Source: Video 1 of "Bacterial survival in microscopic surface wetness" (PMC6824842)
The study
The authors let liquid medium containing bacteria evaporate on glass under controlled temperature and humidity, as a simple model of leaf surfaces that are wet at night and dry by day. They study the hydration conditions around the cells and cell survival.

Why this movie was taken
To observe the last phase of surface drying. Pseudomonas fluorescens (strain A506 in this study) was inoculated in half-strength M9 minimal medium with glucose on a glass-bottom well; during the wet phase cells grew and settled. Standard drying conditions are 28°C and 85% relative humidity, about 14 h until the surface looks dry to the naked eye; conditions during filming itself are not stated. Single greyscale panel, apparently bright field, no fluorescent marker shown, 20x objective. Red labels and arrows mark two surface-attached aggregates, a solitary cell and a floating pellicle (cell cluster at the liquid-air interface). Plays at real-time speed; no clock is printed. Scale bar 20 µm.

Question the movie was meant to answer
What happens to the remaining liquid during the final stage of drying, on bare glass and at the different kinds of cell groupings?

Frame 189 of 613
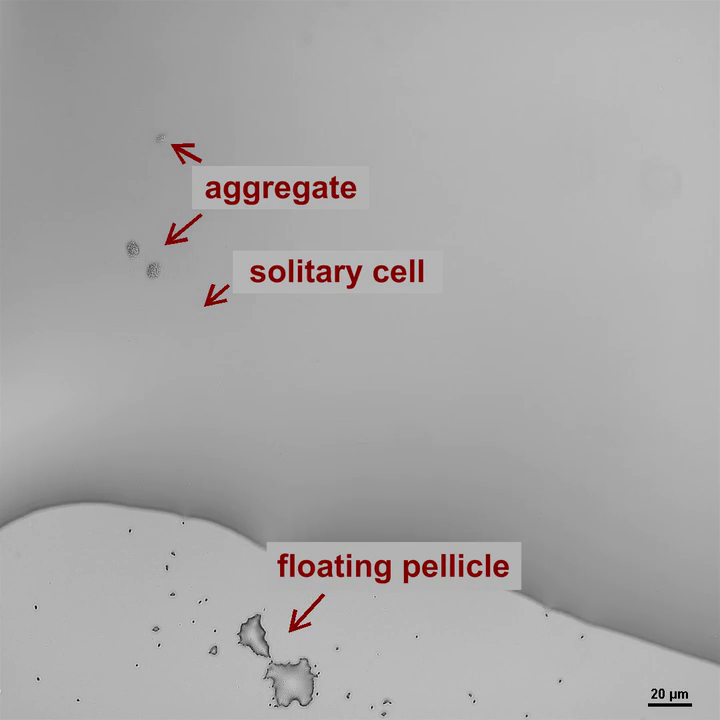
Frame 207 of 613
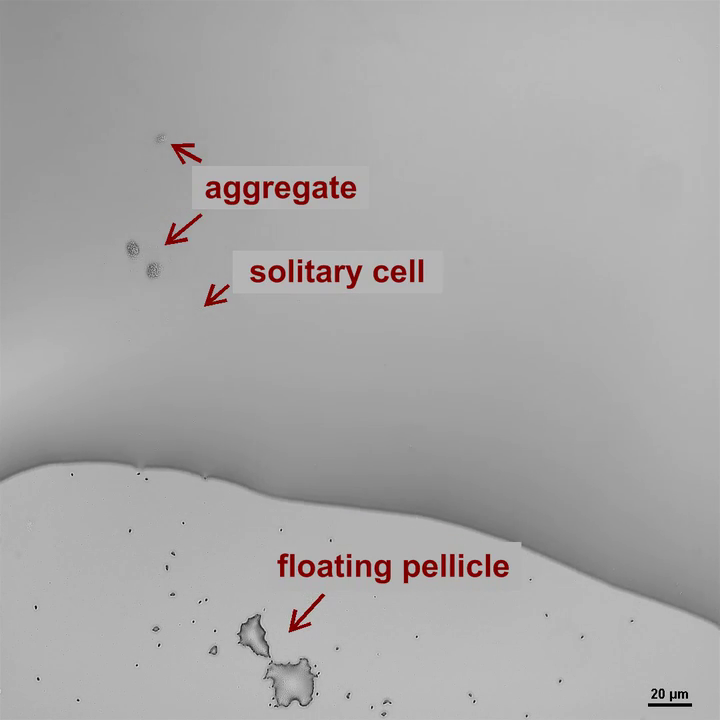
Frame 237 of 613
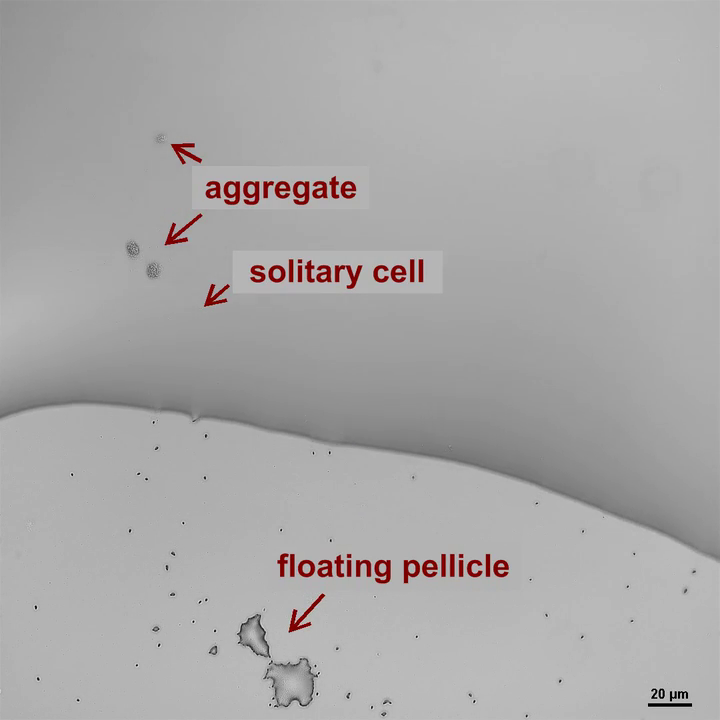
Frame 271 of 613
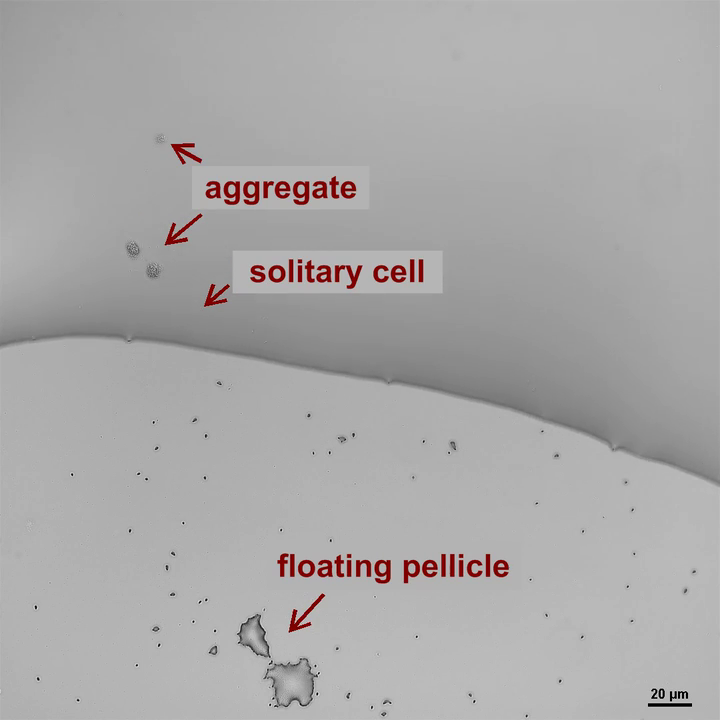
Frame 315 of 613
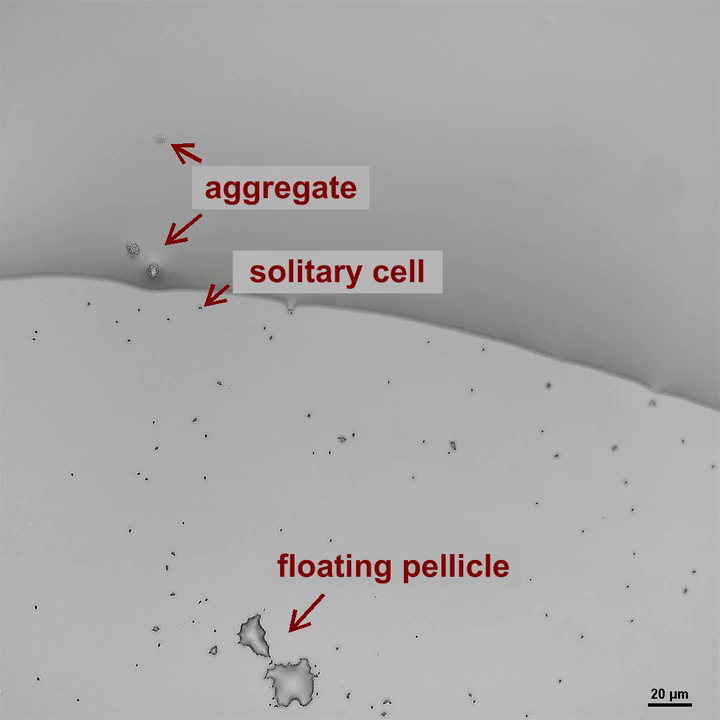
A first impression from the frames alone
Pellicle puddles look flat while aggregate droplets look domed, so similar footprints may hide very different water volumes. Seen: the pellicle puddles have an interior nearly as pale as the bare glass with a narrow dark ragged rim. The pair's droplet, of similar width, is dark almost throughout with small bright points and a smooth margin. This difference persists from isolation to the end. Known: in bright field, sloping liquid surfaces deflect light and look dark, while flat films look pale. Inference: pellicle cells spread one layer thick may hold a thin pancake pinned at many points, while tall aggregates hold a steep cap with more water per footprint. Ranking retained liquid by footprint, as the notes do, could therefore mislead, and the thin puddles might reach extreme salinity or dry sooner.

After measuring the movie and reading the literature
Floating-cell puddles look shallower than clump droplets
In one filmed drying event, both puddles left where floating bacteria settled look shallower and more ragged than the droplets around two surface clump sites, so wet spots of similar area may hold different amounts of water, although nobody has measured their heights.

No height was measured, no focus series exists, and only two pellicle puddles in one movie are certain. What follows is a difference in optical shape, with volume and cause inferred.

As the last liquid drains from glass, bacteria keep some of it. Puddles left by floating pellicles look pale; droplets around surface aggregates look dark. Both pellicle puddles (2 of 2) differ from the aggregate-pair droplet. One nearly matches its footprint (438 against 389 µm²). At 3-4 µm inside the margin, brightness relative to glass is 0.83 and 0.85 in the puddles, 0.57 in the droplet. Cell absorption does not explain this: cell-free liquid beside the pair falls from 0.93 to 0.51 on isolation. Directional lighting is small in the droplet but varies 0.75-0.84 around the larger puddle.

'Flat' is too strong. The puddles darken steadily to the rim: shallow domes. Treating darkness as slope, calibrated on one droplet, the larger puddle holds 1.4-2.8 times less per area. However, the small aggregate droplet has a mean height like that puddle's, so size matters too.

In Video 3, I classed wet spots by whether an aggregate sat there in the first frame. At 350-900 µm², 21 of 21 aggregate-bearing spots are darker than 0.4, and 7 of 8 aggregate-free spots are paler (p=4e-5). These pale spots are not all proven pellicles, and aggregates bias their own class darker. The gap narrows at 900-2000 µm² (0.39 against 0.64) and nearly disappears above 2000 µm² (0.74 against 0.79, n=10 and 2). Video 2 agrees by eye only.

A likely but untested cause is contact-line pinning: many rim cells hold the edge while the film thins, whereas a clump holds liquid up as the margin slides in. Outline is a strong rival: tone tracks circularity (Spearman -0.72), and angular puddles without an evident pellicle also look shallow. Yet nine irregular aggregate-bearing spots stay dark.

The survival inference is unsupported. The authors argue that droplets equilibrate with humid air; concentration was independent of area in M9 bead droplets but not in NaCl alone. Puddle and pair droplet shrank alike, about 3%, late in the movie. Published 24 h droplets look mostly rounded, so the shallow state may be brief.

The paper measures area, assumes volume follows it, and cites an unshown 3D check. The nearest other work altered droplet spread through glass chemistry; a review expects pellicle effects without data. Several supplements remain unopened because calls ran out. I judge this a modest new case of known pinning physics.

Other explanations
1. Cells absorbing or scattering rather than liquid slope (about 5% in Video 1; a partial bias in Video 3). Against: cell-free liquid beside the pair goes from 0.93 while submerged to 0.51 after isolation; aggregates look bright inside the droplet. For: aggregates are dark in Video 3 frame 1.
2. Focus or oblique illumination (about 10%). For: Video 3 puddles are shaded unequally on two sides, with clipping; B in Video 1 varies 0.75-0.84 by side. Against: pair droplet varies only 0.51-0.57, and both tones occur in one field. No focus series exists.
3. Angular outline, whatever pins it, rather than cell grouping (about 35%, overlaps with the pinning mechanism). For: Video 3 tone tracks circularity (Spearman -0.72, n=74); Video 2 has shallow-looking angular puddles with few rim cells and no evident pellicle. Against: in 350-900 µm², 9 of 9 aggregate-bearing spots with circularity below 0.8 are still dark (0.15 or less), while the 8 aggregate-free ones with circularity 0.58-0.79 are 0.35-0.89 (values).
4. Stiff pellicle skin flattening the puddle (about 10%). Cells span the puddle in Video 2; small aggregate-free pale spots in Video 3 may not need it. Untested.
5. Locally thinner film where pellicles stranded (about 15%). Against: both kinds lie side by side in Video 3. Film thickness was not measured.

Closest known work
PMC6824842 (source, opened): the same puddles filmed, pinning named as mechanism, area-volume monotonicity assumed; no shape comparison by cell grouping in the parts read. PMC9723546 (opened, passages) is the nearest other result: sprayed P. putida droplets on glass with contact angles of about 90 and 42 degrees, where spread through area-to-volume ratio changes cell density and plasmid transfer. Same: footprint alone is not volume. Differs: spread is set by glass chemistry, not by cell grouping. PMC8076497 (opened, passages): review expecting aggregates, flocs and floating pellicles to affect wetness, no data seen. PMC6824863 (opened, passages): commentary on larger and thicker films; no pellicle comparison seen. PMC5040479 (dewetting film into a drop): opening only, not opened. Left as new: the paired comparison of pellicle puddle and aggregate droplet shapes, on 2 puddles.

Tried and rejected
'Flat pancake': rejected, gradients reach the centre. Extreme salinity or earlier drying: no support; over frames 401-613 puddle B and the pair droplet shrank by about the same 3%, within seconds only. Absolute height: not attempted, optics not calibrated. First Video 3 segmentation under-segmented large pale puddles and is kept only for the circularity trend; replaced by the class-from-frame-1 test. Its aggregate threshold was varied: 1-6 px gives 21 versus 8, 10 px gives 19 versus 10 with 3 of 10 'aggregate-free' spots below 0.4 (p=3e-5). One pale spot (tone 0.89) may be background. Video 2 not quantified. Six literature searches gave no direct match.

